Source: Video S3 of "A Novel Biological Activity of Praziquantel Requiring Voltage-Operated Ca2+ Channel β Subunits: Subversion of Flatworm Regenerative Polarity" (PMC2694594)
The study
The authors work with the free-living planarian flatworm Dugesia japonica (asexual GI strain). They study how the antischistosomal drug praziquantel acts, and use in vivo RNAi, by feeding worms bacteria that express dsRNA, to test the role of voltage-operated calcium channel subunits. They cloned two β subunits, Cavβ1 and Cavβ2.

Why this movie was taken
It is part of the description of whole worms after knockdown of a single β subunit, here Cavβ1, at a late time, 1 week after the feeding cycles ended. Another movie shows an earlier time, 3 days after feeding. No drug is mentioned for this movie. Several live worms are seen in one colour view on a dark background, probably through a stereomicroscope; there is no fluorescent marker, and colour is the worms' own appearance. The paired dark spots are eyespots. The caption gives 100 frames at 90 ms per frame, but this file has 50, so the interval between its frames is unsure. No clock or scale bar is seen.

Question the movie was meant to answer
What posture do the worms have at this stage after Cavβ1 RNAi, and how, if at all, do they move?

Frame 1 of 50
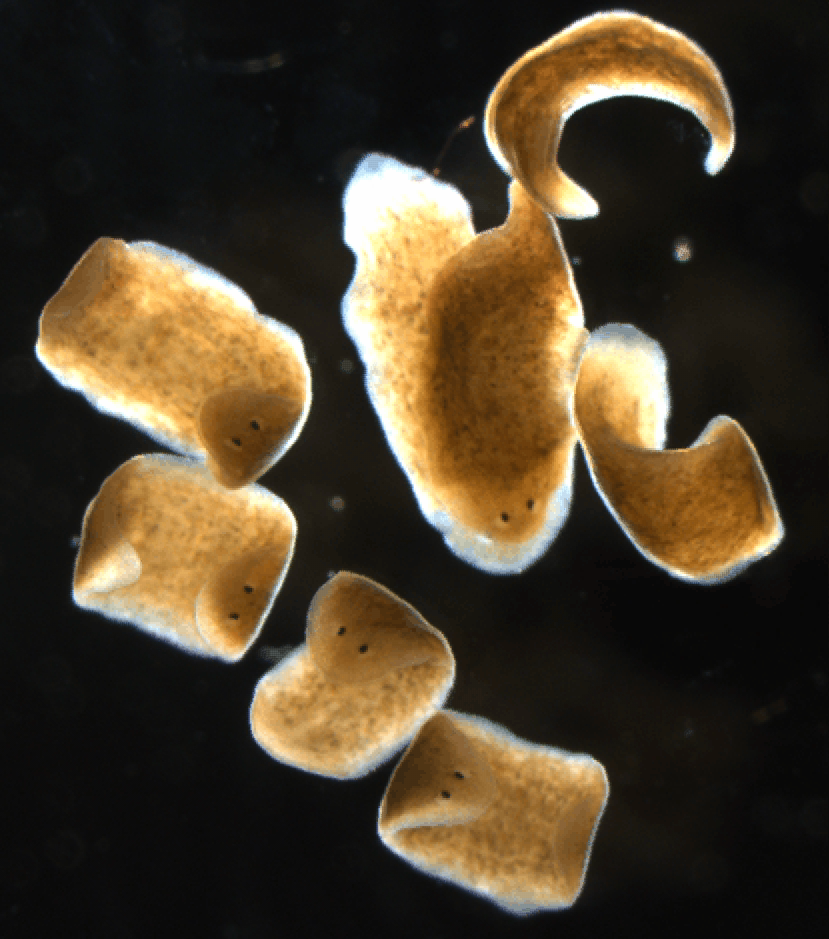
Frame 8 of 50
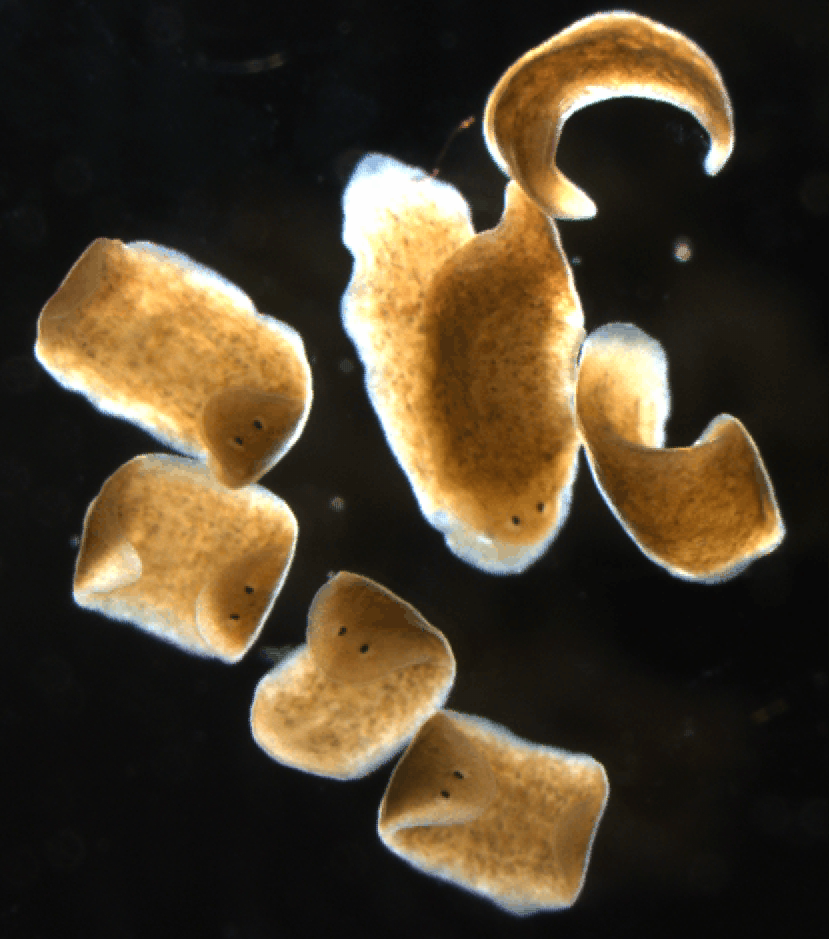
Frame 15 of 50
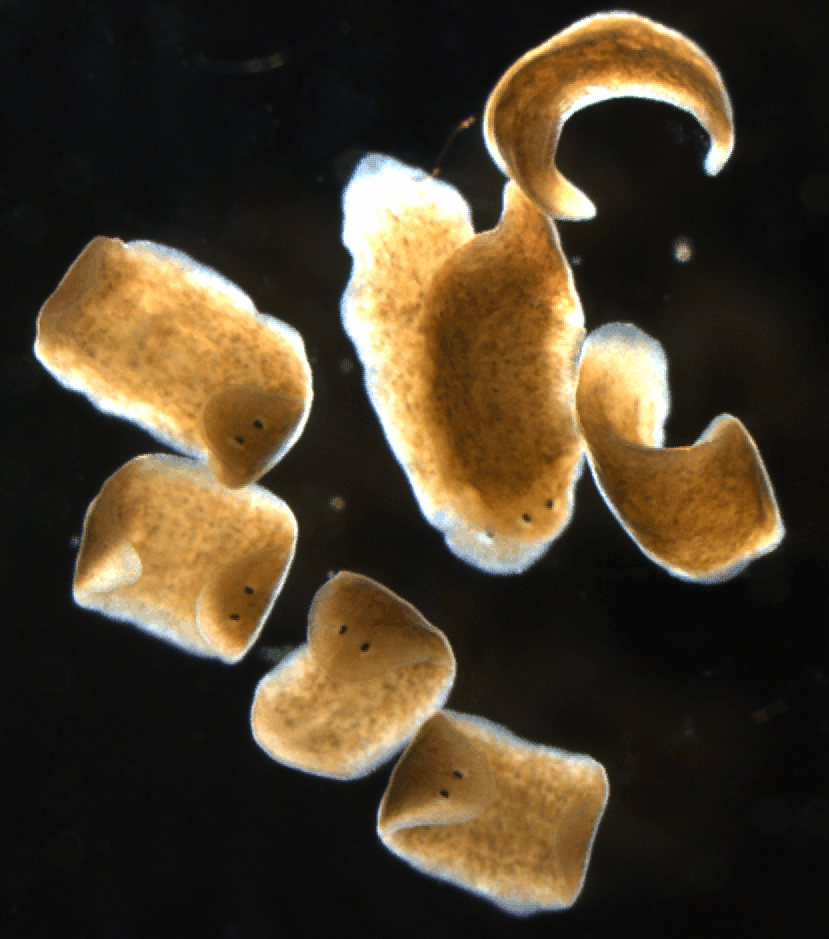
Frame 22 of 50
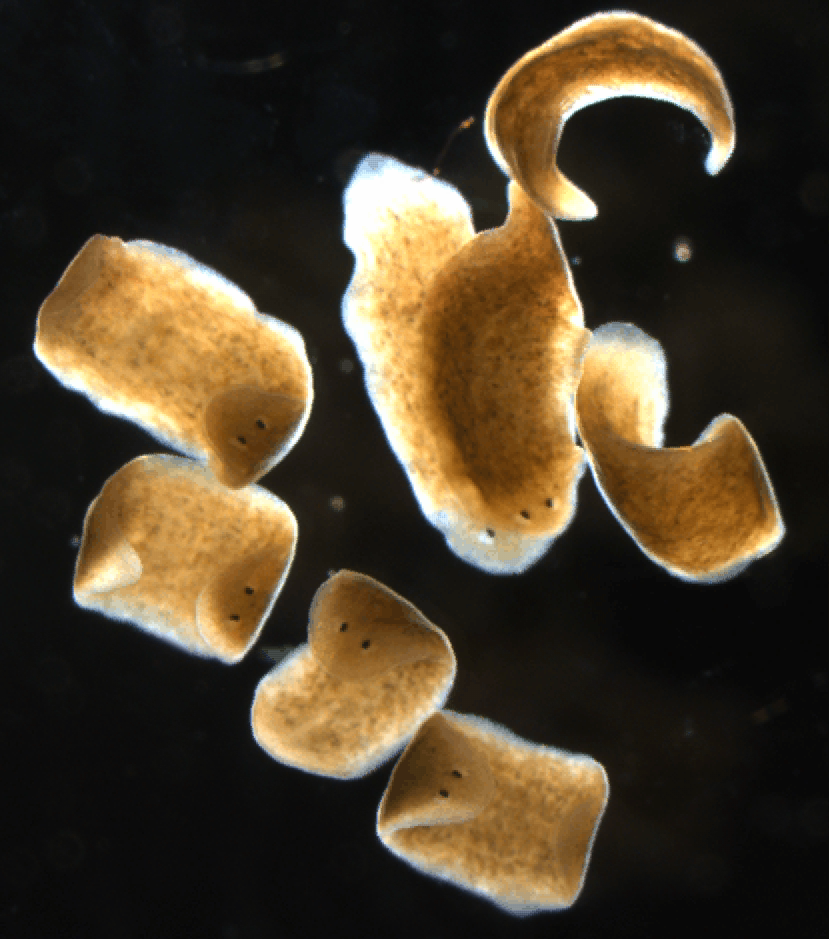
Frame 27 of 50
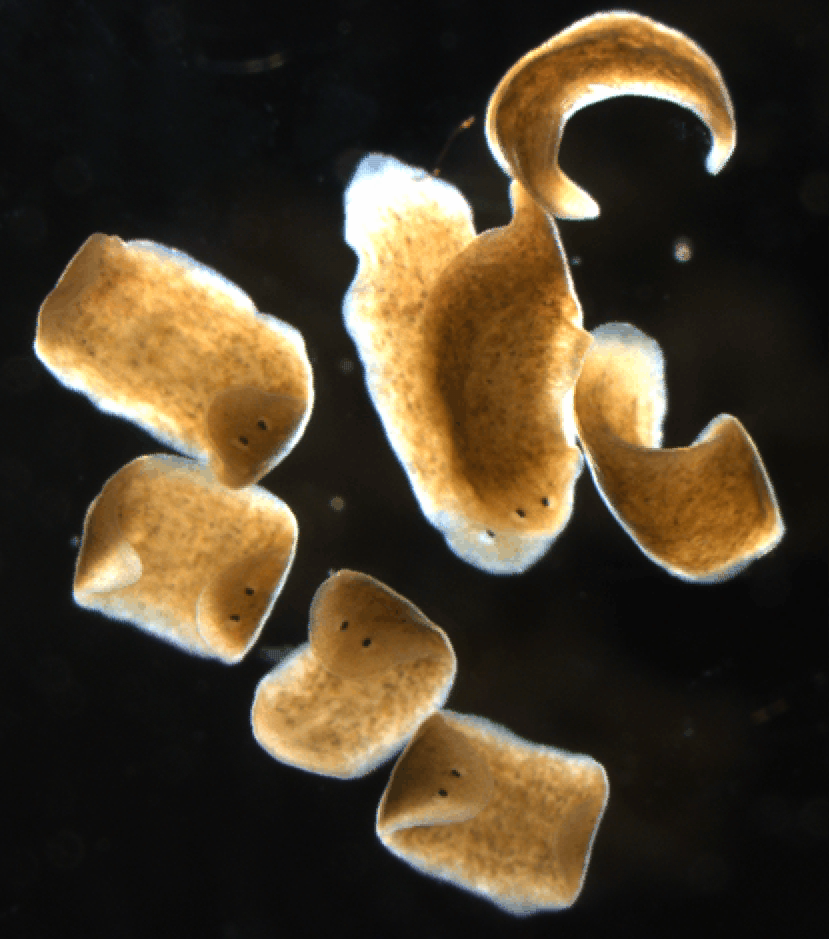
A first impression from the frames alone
All four clear head folds go toward the same, paler body face and hold without unfolding or gliding. Frames: in four worms the eye-bearing head lies over a paler trunk surface, some with the tail end tucked too, and all four folds persist from frame 1 to 50. No head is folded onto the darker, eye-bearing face. Knowledge: dorsoventral posture in planarians depends on the balance of body-wall muscle on the two faces, and eyes are dorsal. Inference: Cavβ1 loss leaves tone biased toward the ventral face, which is more specific than general paralysis or symmetric shortening. Normal resting posture is flat, so a one-sided bias shared by several animals is a clear phenotype. The clip spans only seconds, so longer persistence is not shown.

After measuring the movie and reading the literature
Curled worms fold belly-side in, heads creep slowly
In a clip of flatworms with reduced Cavβ1, all four worms whose head fold can be scored have the head over the belly side, as the paper's own figure already shows, and at least three of those four heads slowly creep toward the crease instead of being fixed.

The test that would decide the mechanism is missing: there is no control-RNAi movie, side view, muscle relaxant or measure of muscle tone. What can be checked is posture and movement.

Planarians carry their eyes on the back. In 4 of 4 scorable worms, of at least seven bodies in view, the head lies over the trunk with both eyes facing the viewer, so the face beneath it is the belly. Three of the four also tuck the tail. None glides. Whole-field mask overlap between first and last frames is 0.91, against 0.13 for the early corkscrewing Cavβ1 worm and 0.28 for the gliding Cavβ2 worm.

The folds persist, but they are not rigid. All four eye pairs creep toward their own crease, by 3.5 to 15.6 pixels. Texture matching shows this relative to the trunk clearly in three worms; the square worm's relative shift is only about 2 pixels and is marginal. Debris is still and a planted shift was recovered, but trunks also move 1 to 4 pixels. The flap edge shifted clearly only in the left and heart worms, so slight unfolding is likely there, while tilting in depth remains possible. The cause, active or passive, is unknown. The central body also moves, uncovering a third eyespot.

The direction argument is weaker than it looks. A dorsally folded head would hide its eyes, so choosing folds by visible eyes favours ventral ones, and at least three bodies cannot be scored. Four of four is p = 0.125 at best. The paler trunk is not independent evidence, as double layers look darker.

Ventral curling is also ordinary. Planarian ventral body-wall muscle is more developed than dorsal, which could bias unregulated contraction. Ventral curling follows knockdown of unrelated genes and is described as typical of stem-cell loss, although Cavβ1 worms still regenerate. The early Cavβ1 movie shows twisting and lateral bending, and a PZQ-treated Cavβ1 worm in Figure 5A is not folded.

The source paper, the nearest known work, calls these worms curled and immobilized, citing this movie. Figure 4B appears to show two of these same worms, mirror-reversed, and a double-knockdown worm folded likewise; Figure 4C shows a bipolar Cavβ1 worm with both eyed ends folded in. The fold direction is thus pictured, though I found no text naming it. What remains new is a small correction to 'immobilized': slow head drift. Chan et al. 2016, on a planarian neuromuscular calcium channel, could not be read.

Verdict: ventral posture real in four worms and already pictured; strict holding not correct; the tone-bias mechanism plausible, untested and not shown to be specific to Cavβ1.

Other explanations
1. Cavβ1-specific loss of dorsal muscle tone or dorsal motor drive (about 10%). For: same direction in 4 of 4 scorable worms. Against: normal anatomy already predicts this direction; no dorsal/ventral data found. Untested.
2. Sickness or stem-cell-type ventral curl (about 15%). For: ventral curling is described as typical of stem-cell loss (PMC8807557). Against: Cavβ1 worms still regenerate; no head regression or lysis seen.
3. Selection by visible eyes (certainly contributes; as the whole explanation about 8%). Against as the whole: folded worms in Figs 4B (double knockdown), 4C and 5A are also eye-outward, but they carry the same bias and some are other treatments.
4. Handling or light-evoked contraction (about 2%). Not excluded, as no control-RNAi movie exists; Xen worms in Fig 4B are not folded.
Stage drift or imaging artefact as the cause of head motion: rejected, since debris is still, trunks move less, and heads move in different directions.

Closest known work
Nearest: PMC2694594 (opened; Figs 4, 5 viewed): same worms and phenotype, called curled and immobilized, ventral direction visible in Fig 4B. Left as new: only the slow head drift and stating the direction in words.
PMC8807557 (opened): ventral curling after prpf19 (33/121) and not4 (7/37) RNAi, described as typical of stem-cell loss; same class of posture, different genes, species and cause.
PMC4744845 (opened): ventral body-wall muscle more developed than dorsal; an ordinary reason for the direction; no Cavβ.
PMC3930560 (opened): later work on Ca2+ entry and PZQ in planarians; no curl in the passages found.
PMC5124351 (opened): dataset note pointing to Chan et al. 2016 on a Ca2+ channel in planarian neuromuscular function; that article was not found in the open collection and was not read, so it remains a gap.
PMC8776034 (not opened; abstract title): Cavβ silencing and locomotion defects in a nematode.

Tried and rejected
Phase correlation of patches locked at zero shift, including where overlays show movement; replaced by normalised texture matching checked with a planted shift. The debris tracker failed in a check and was replaced. No duplicate frames: interframe differences 1.76-1.97, so a freeze does not explain stillness. Connected components merged touching worms, so body lengths were not used. Searches for Cavβ and curling in planarians found no other paper. PMC3439970 and PMC6453901 were opened for curling: no such passage.

